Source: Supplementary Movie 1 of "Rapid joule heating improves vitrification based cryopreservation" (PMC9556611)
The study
The authors cool samples in liquid nitrogen while they rest on a thin metal conductor, then rewarm them by sending a voltage pulse through the metal. They test this on adherent cells, Drosophila embryos and rat kidney slices, with different concentrations of cryoprotectant.

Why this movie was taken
To watch for ice during rewarming. Wild-type (WC1b) Drosophila melanogaster embryos, about 22 h old, were loaded with 27% ethylene glycol + 9% sorbitol, laid on a woven stainless steel mesh (wire 30 µm, openings 38 µm) and plunged into liquid nitrogen. One pulse (290 V, 1 ms) is applied to the mesh. Greyscale high-speed video through a dissecting microscope, no fluorescent marker; the authors read white as ice and dark as melted. 3000 frames per second, 352 frames, about 117 ms in all; the printed frame counter runs from 3025 to 3376. The moment of the pulse is not labelled. No scale bar; the mesh gives the scale.

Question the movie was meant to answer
Does the appearance of the embryos change during rewarming, how, and when?

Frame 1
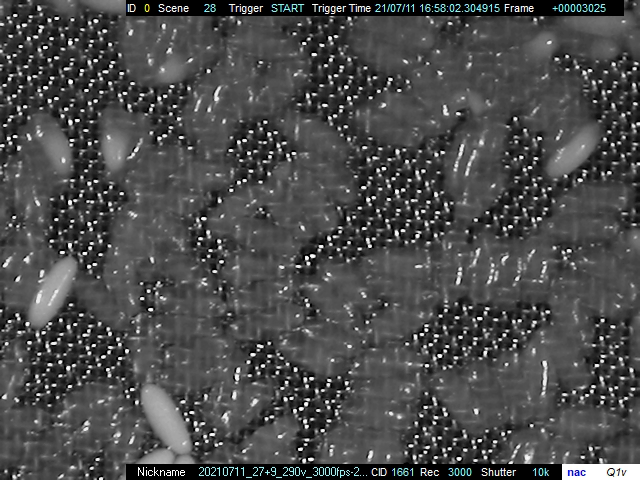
These are Drosophila embryos about 22 h old. In the published protocol, 22 h at 20 °C is early stage 16: head involution and dorsal closure are complete, so the larval body plan is in place, but the impermeable cuticle that would keep cryoprotectant out is not (PMC8065140). The chorion is normally bleached away and the remaining envelope made permeable. The water in these tissues is the hazard, because ice crystals can rupture cells. Loading counters this: ethylene glycol enters the cells, while the sorbitol step draws water out, so the remaining fluid can set as a glass in liquid nitrogen. Rewarming is the second danger, since partly protected tissue can crystallise between the glass transition and melting. The pulse should heat the wires within about a millisecond, after which heat must diffuse up through each embryo, roughly 180 µm thick, probably over tens of milliseconds. The experiment asks whether ice appears in that interval.

For now the embryos fall into two states. Most of the material is translucent, with the weave showing faintly through crowded patches in which lengthwise glints suggest embryos lying side by side. Elsewhere, vitrified fly embryos on this kind of mesh are transparent with the mesh visible beneath, and those with internal ice are opaque white (PMC10797434). A few embryos here are opaque, pale ellipsoids of that kind, perhaps because they took up less cryoprotectant and froze during cooling. One frame cannot show whether the pulse has fired.

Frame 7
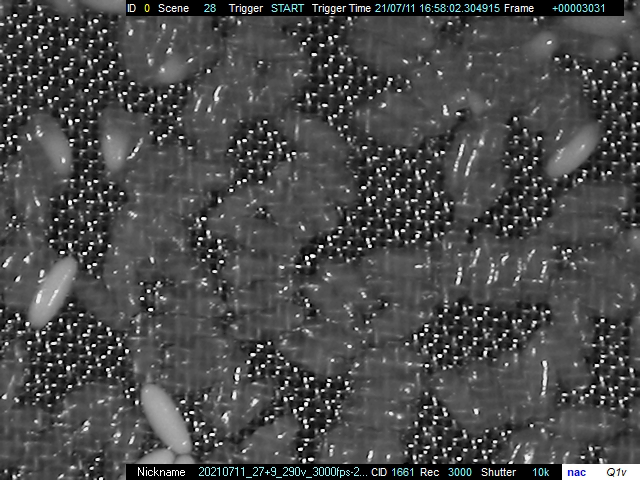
Neither population of embryos changes state over these 2 ms. The translucent embryos stay clear enough to show the weave beneath them, and the few pale, opaque ones keep their brightness and outlines, so no ice is seen forming or melting.

If the pulse has not yet fired, this is what deeply cold tissue should do. Below the glass transition, water and ethylene glycol are too immobile to build crystals, and ice already present has no heat to melt it. If the pulse has just fired, the stillness would be a matter of diffusion: in 2 ms, heat should penetrate only about 15 to 30 µm from the wires, leaving most of each embryo cold. The frames cannot separate these cases, but the steady wires and embryos give no sign of heating, so I would treat this as the baseline against which any whitening or clearing can be judged.

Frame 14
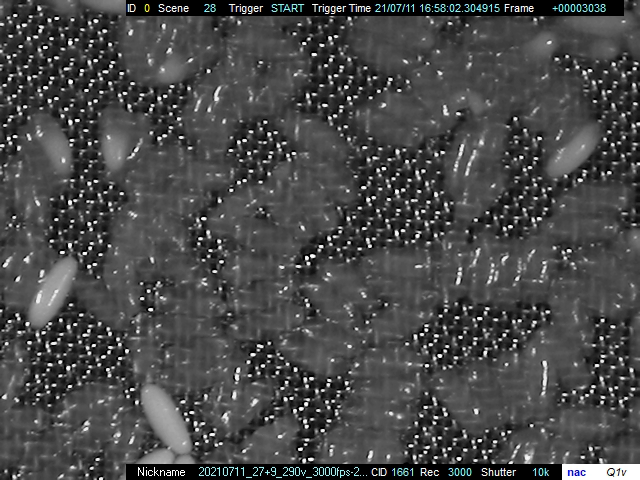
The embryos still show no clear change of state. The translucent ones stay clear over the weave, with no whitening that would mark crystals forming, and the pale ones keep their outlines. In the last frame a couple of the pale embryos look very slightly dimmer, but this is too faint to call melting.

The longer quiet does carry information. More than 4 ms have now passed since recording began, so if the pulse had fired before the first frame, heat should have reached roughly 20 to 40 µm into each embryo, and the tissue against the wires would probably have started to crystallise or melt. Seeing neither makes an unheated, glassy state more likely, although changes on the wire-facing underside could be hidden from a camera above. If the faint dimming is real, it should deepen over the next few milliseconds, and ice nearest the wires should clear first.

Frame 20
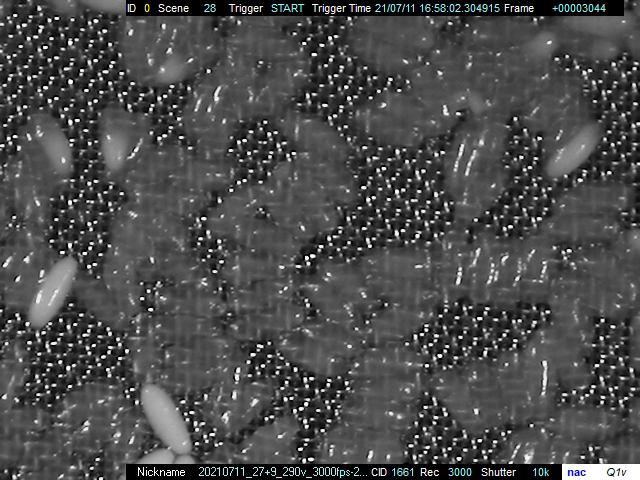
The embryos hold their states through another 2 ms. The translucent ones stay clear enough to show the weave, with no lasting whitening that would mark growing crystals. The pale ones remain opaque to their edges, as expected if their ice is still intact. The faint dimming I noted earlier has not clearly deepened, so it was probably flicker rather than the start of melting.

About 6 ms of recording have now passed without a visible response. The pale embryos are the more informative group here, because clear tissue could pass from glass to liquid without altering its light scattering, whereas melting ice should lose its scatter. Their persistence therefore favours tissue that is still cold, probably before the pulse. It does not exclude a recent pulse, since ice could be melting on the underside against the wires while the upper part still scatters light.

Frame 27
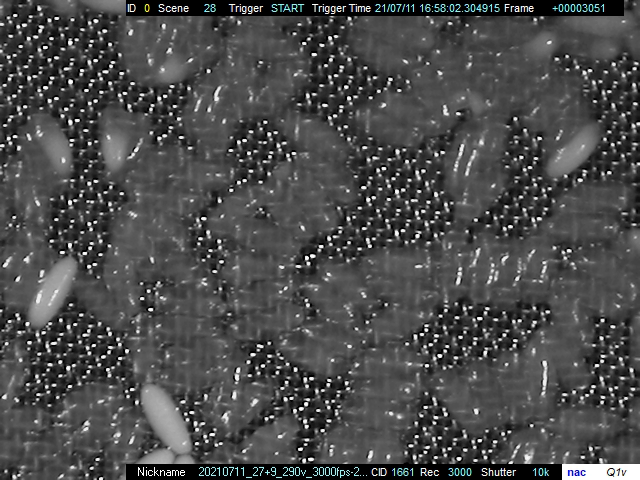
The embryos remain unchanged for a further 2.3 ms: the translucent ones still show the weave beneath them, and the pale ones keep their brightness and smooth outlines. Neither crystallisation nor melting is visible.

About 8.7 ms have now passed since recording began. Had the pulse come before the first frame, heat should have spread roughly 30 to 60 µm from the wires, up to a third of an embryo's thickness, and thin material at the margins of the translucent patches should have responded first. Those margins are steady too, so tissue still held as a cold glass, before the pulse, looks increasingly likely.

I should qualify my use of the pale embryos as evidence of cold, because it holds only if ice makes them opaque. Poor permeabilisation could have kept cryoprotectant out and let them freeze, but yolk in undeveloped or dead embryos also scatters light and would not clear on warming.

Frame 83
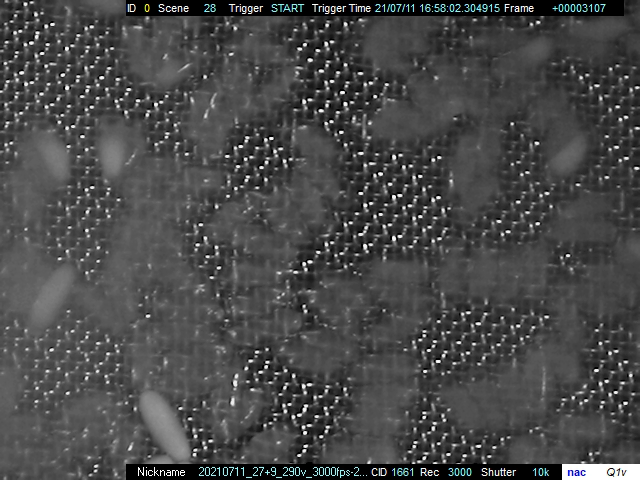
The pulse almost certainly fires about 3 ms into this interval: the mesh abruptly jolts and begins to rock in and out of focus, and the embryos then respond, probably to heat from the wires. The pale embryos do not respond together. The one lying alone at left stays bright through the first blur, then loses much of its scatter within about 4 ms, starting roughly 7 ms after the jolt. Those at upper right fade more gradually, while the pair at upper left and the one near the lower edge keep most of their brightness. Ice melting as heat diffuses upward would act at this speed, and unequal ice content or wire contact would stagger it. A veil, probably cold vapour, also spreads over tissue and bare mesh on the left, and explains part of the fading there.

Several translucent embryos, chiefly in the right half, become less transparent. Each time the bare mesh returns to focus, the weave beneath them is fainter than before the jolt, in some by a third to a half, although they grow no brighter. Fine crystals forming as the glass softens could do this, but so could a roughened or frosted surface, since their glints vanish too, or embryos lifting slightly off the wires. No translucent embryo turns the opaque white of the pale ones, so any new ice here is slight.

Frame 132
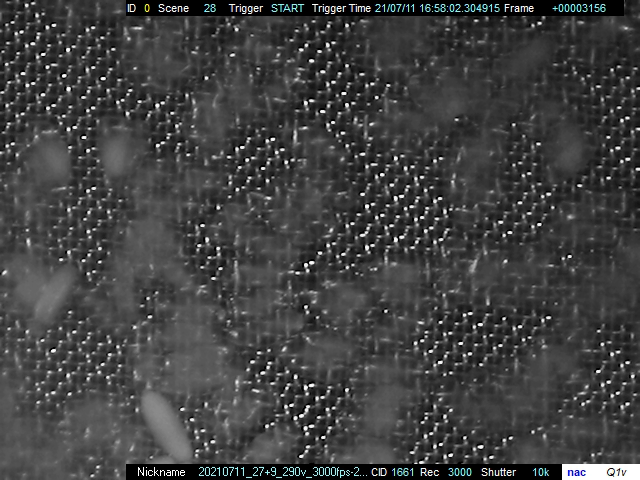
The embryos in the right half and centre are clearing, as expected if heat from the wires is melting ice through their thickness. Over these 16 ms the weave emerges beneath these crowded patches, first at their thin margins, and haze is left in rounded islands, probably the thicker embryo centres. Heat could by now have spread roughly 100 µm from the wires, so thick regions should clear last. The mesh twice swings out of focus, but the clearing outlasts it.

One crowded patch, beside the lowest embryo, behaves differently. It whitens slightly, to about 15% above its level before the jolt, peaks about 40 ms into the recording and then starts to fade, while the nearest bare mesh changes little. That is what weak, transient ice growth during rewarming would look like, though the veil on the left makes it uncertain.

The pale embryo at far right has faded to a blurred remnant. The one lying alone and the pair at upper left dim later and are still distinct pale bodies at the end. The lowest embryo dims only slightly and keeps a sharp outline, so thicker ice, poor wire contact or yolk all remain possible.

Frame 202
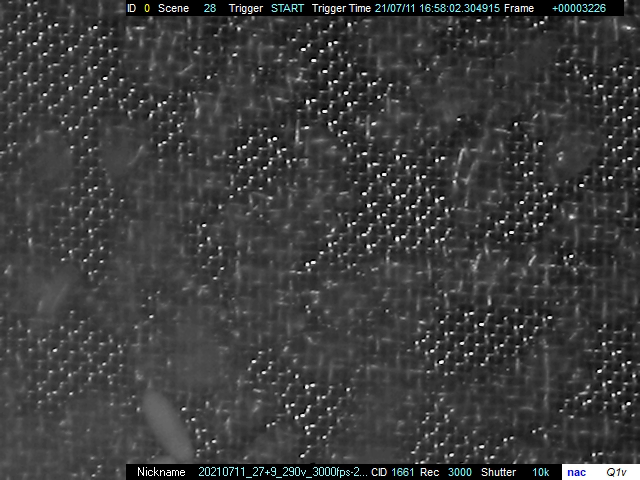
The embryos are finishing their melt: most of the ice that scattered light is gone, and clearing slows as little remains. In these 23 ms the weave comes to show through most of the crowded patches, with the slightly whitened island beside the lowest embryo lagging behind. Most of the loss comes in the first 15 ms, with only slow fading afterwards. The paired embryos at left and the one at far right are now faint shadows. Roughly 55 ms after the jolt, heat could have spread about 75 to 150 µm, close to an embryo's full thickness, so melting last at the top and centre fits.

Curved glints reappear along some clear embryos, suggesting smooth, wet surfaces and broadly intact shapes, though not survival. The lowest embryo loses about a quarter of its brightness but stays opaque and sharply outlined. Nearby bare mesh dims much less, so most of that fading belongs to the embryo, probably ice melting inside it, and residual ice and yolk both remain possible for what is left. No late whitening appears, arguing against visible refreezing.

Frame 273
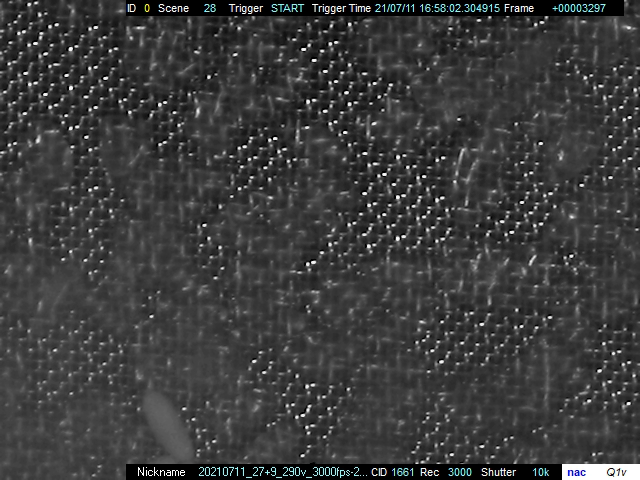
The embryos have almost finished clearing and are settling into a steady state. The last scattering fades mainly in the first 15 ms of this interval: the embryo with lengthwise glints at left becomes very faint, and the haze beside the lowest embryo thins until the weave shows through. Bare mesh beside them gains no contrast, so this is tissue clearing rather than vapour lifting. Over the final 9 ms the tissue hardly changes, as expected once most ice has melted. A faint brightening at far right covers tissue and bare mesh alike, so it is probably vapour. About 80 ms after the jolt, heat could have crossed an embryo's full thickness, leaving little cold tissue.

The lowest embryo dims slightly but remains opaque and sharply bounded. Poor wire contact could still preserve ice there, but yolk or dead, opaque tissue becomes more plausible now that its neighbours have cleared.

If the slowest tissue rose by nearly 200 °C within roughly 60 to 80 ms, it warmed at about 1.5 to 2 × 10⁵ °C per minute. The critical rewarming rate estimated for this mixture is higher, 6.8 × 10⁵ °C per minute (PMC10797434), so the parts farthest from the wires may have had time to grow a little ice, while tissue near them warmed faster. No embryo whitens again.

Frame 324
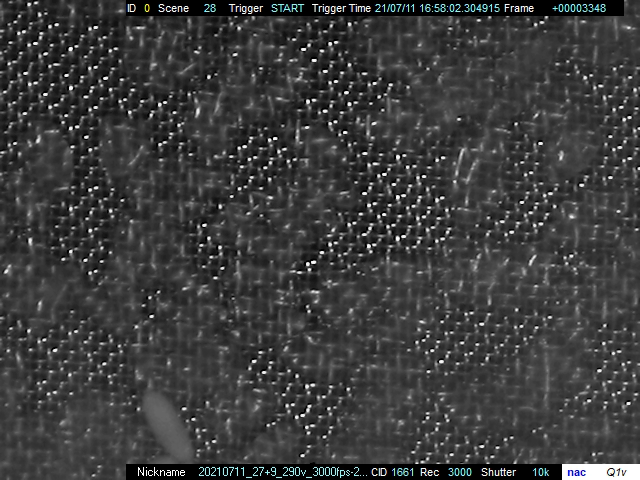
The embryos look largely melted and now hold steady: over these 17 ms the clear ones keep their outlines and glints, and none whitens on its own, so there is no sign of ice re-forming. The main change is a veil that thins at left and thickens slightly at right. It crosses bare mesh as well as tissue, so it is probably cold vapour or condensed fog drifting rather than crystals melting or forming inside embryos.

As the veil lifts at left, the formerly pale embryos there show as faint, rounded bodies through which the weave is visible, as it is through the one at far right, consistent with gross shape surviving the melt. The lowest embryo stays opaque and sharply bounded, and it has stopped dimming. Almost 100 ms after the jolt, heat should have crossed it if contact was good, so yolk or dead tissue seems likelier than remaining ice, though poor wire contact remains possible.

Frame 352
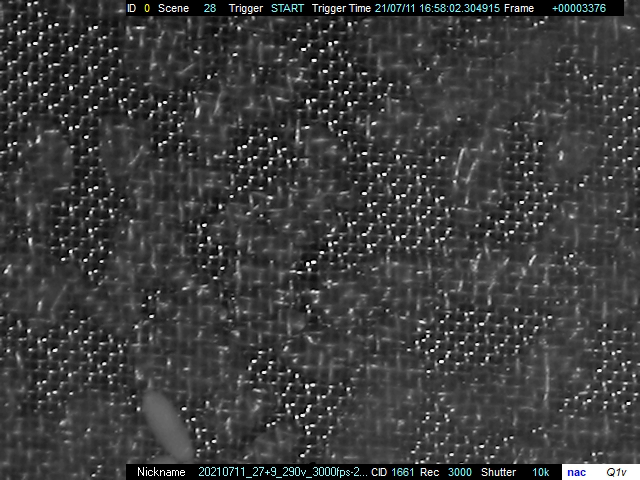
The embryos have reached a stable state: over these last 9 ms the clear ones keep their outlines, glints and the view of the weave beneath them, and none whitens. The only change is a faint haze that shifts over bare mesh as well as tissue, so it is probably residual cold vapour rather than ice melting inside embryos. The lowest embryo also holds its opacity and sharp edge, which makes yolk or dead tissue likelier than ice, though poor wire contact cannot be excluded.

Across the movie, the embryos did change appearance. They were steady for about 11 ms, until the mesh jolted; pale ones then faded at different times, and most clearing was over within roughly 60 to 80 ms of the jolt. Several translucent embryos first turned less transparent, and one crowded patch whitened weakly before clearing, so a little ice may have formed during rewarming, but no embryo turned from clear to opaque white. Clear tissue and intact outlines fit a completed melt, but hatching would be needed to show survival.

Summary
Each embryo is probably near early stage 16, and its water should set as glass if cryoprotectant loading succeeded; where it fails, ice forms and scatters light. The wires supply heat from below, and it must diffuse up through roughly 180 µm of tissue. For the first 11 ms or so, most embryos were translucent and a few were opaque, with no change. At about 11 ms (counter 3059) the mesh jolts abruptly, probably at the pulse.

The isolated pale embryo at left stayed bright through the first blur, dropped sharply 7 to 11 ms after the jolt (partly behind a veil), held until about 40 ms, then faded to a faint body by about 65 ms. The pair at upper left faded mainly after 35 ms. Several translucent embryos lost some transparency just after the jolt, then cleared from their thin margins inward, the right half by about 50–65 ms and the left by 90–100 ms. This fits ice melting by diffusing heat, although vapour and defocus contributed. One embryo in full view stayed opaque. Clear bodies then held steady to 117 ms, without renewed whitening.

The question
Yes: the embryos' appearance changed, but the movie answers only partly. Counters 3025 and 3044 show the unchanged state; the change begins near 3059. By 3107 (27 ms), some pale embryos have dimmed, and the weave under several once-translucent embryos is fainter than at the start. By 3297 (91 ms), the weave shows through most tissue, and 3376 differs little. Melting of existing ice is therefore well supported.

A little new ice probably formed too, but this is less certain. The weave faded under some embryos while bare mesh nearby was sharp, and one crowded patch beside the lowest embryo whitened by about 15%, peaking near 40 ms, before clearing. Surface frosting, lifting off the wires or vapour could mimic both. In the companion movie with 21% ethylene glycol, whole translucent embryos whiten unmistakably within about 20 to 40 ms of its jolt and then fade; nothing that strong occurs here, as expected if more cryoprotectant holds back ice. The unmarked pulse limits exact timing, and clearing does not demonstrate survival.

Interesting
1. Embryos in one batch began either opaque or translucent. Uneven permeabilisation probably left some with too little cryoprotectant, so they froze on cooling. Moderately sure. Dye uptake scored before cooling, followed by tracking each embryo's opacity and hatching, would test it.

2. The lowest embryo lost about 40% of its brightness by 70 ms, then stopped dimming and stayed opaque and sharply bounded. It probably held ice that melted, over a background of yolk, arrested development or death before freezing; surviving ice through poor wire contact is an alternative. Low confidence. Imaging the same embryo before loading and after full thaw would separate these: ice should vanish on thaw, whereas yolk or dead tissue should stay opaque.

3. The mesh jolts, then oscillates with a period near 8 ms, dying away over several cycles, while embryos are passing from glass to fluid. This could crack brittle tissue or shear membranes. The motion is clear; damage is speculative, since gross outlines persist. Comparing clamped and free meshes at matched heating, then scoring cuticle formation, membrane integrity and hatching, would test it.

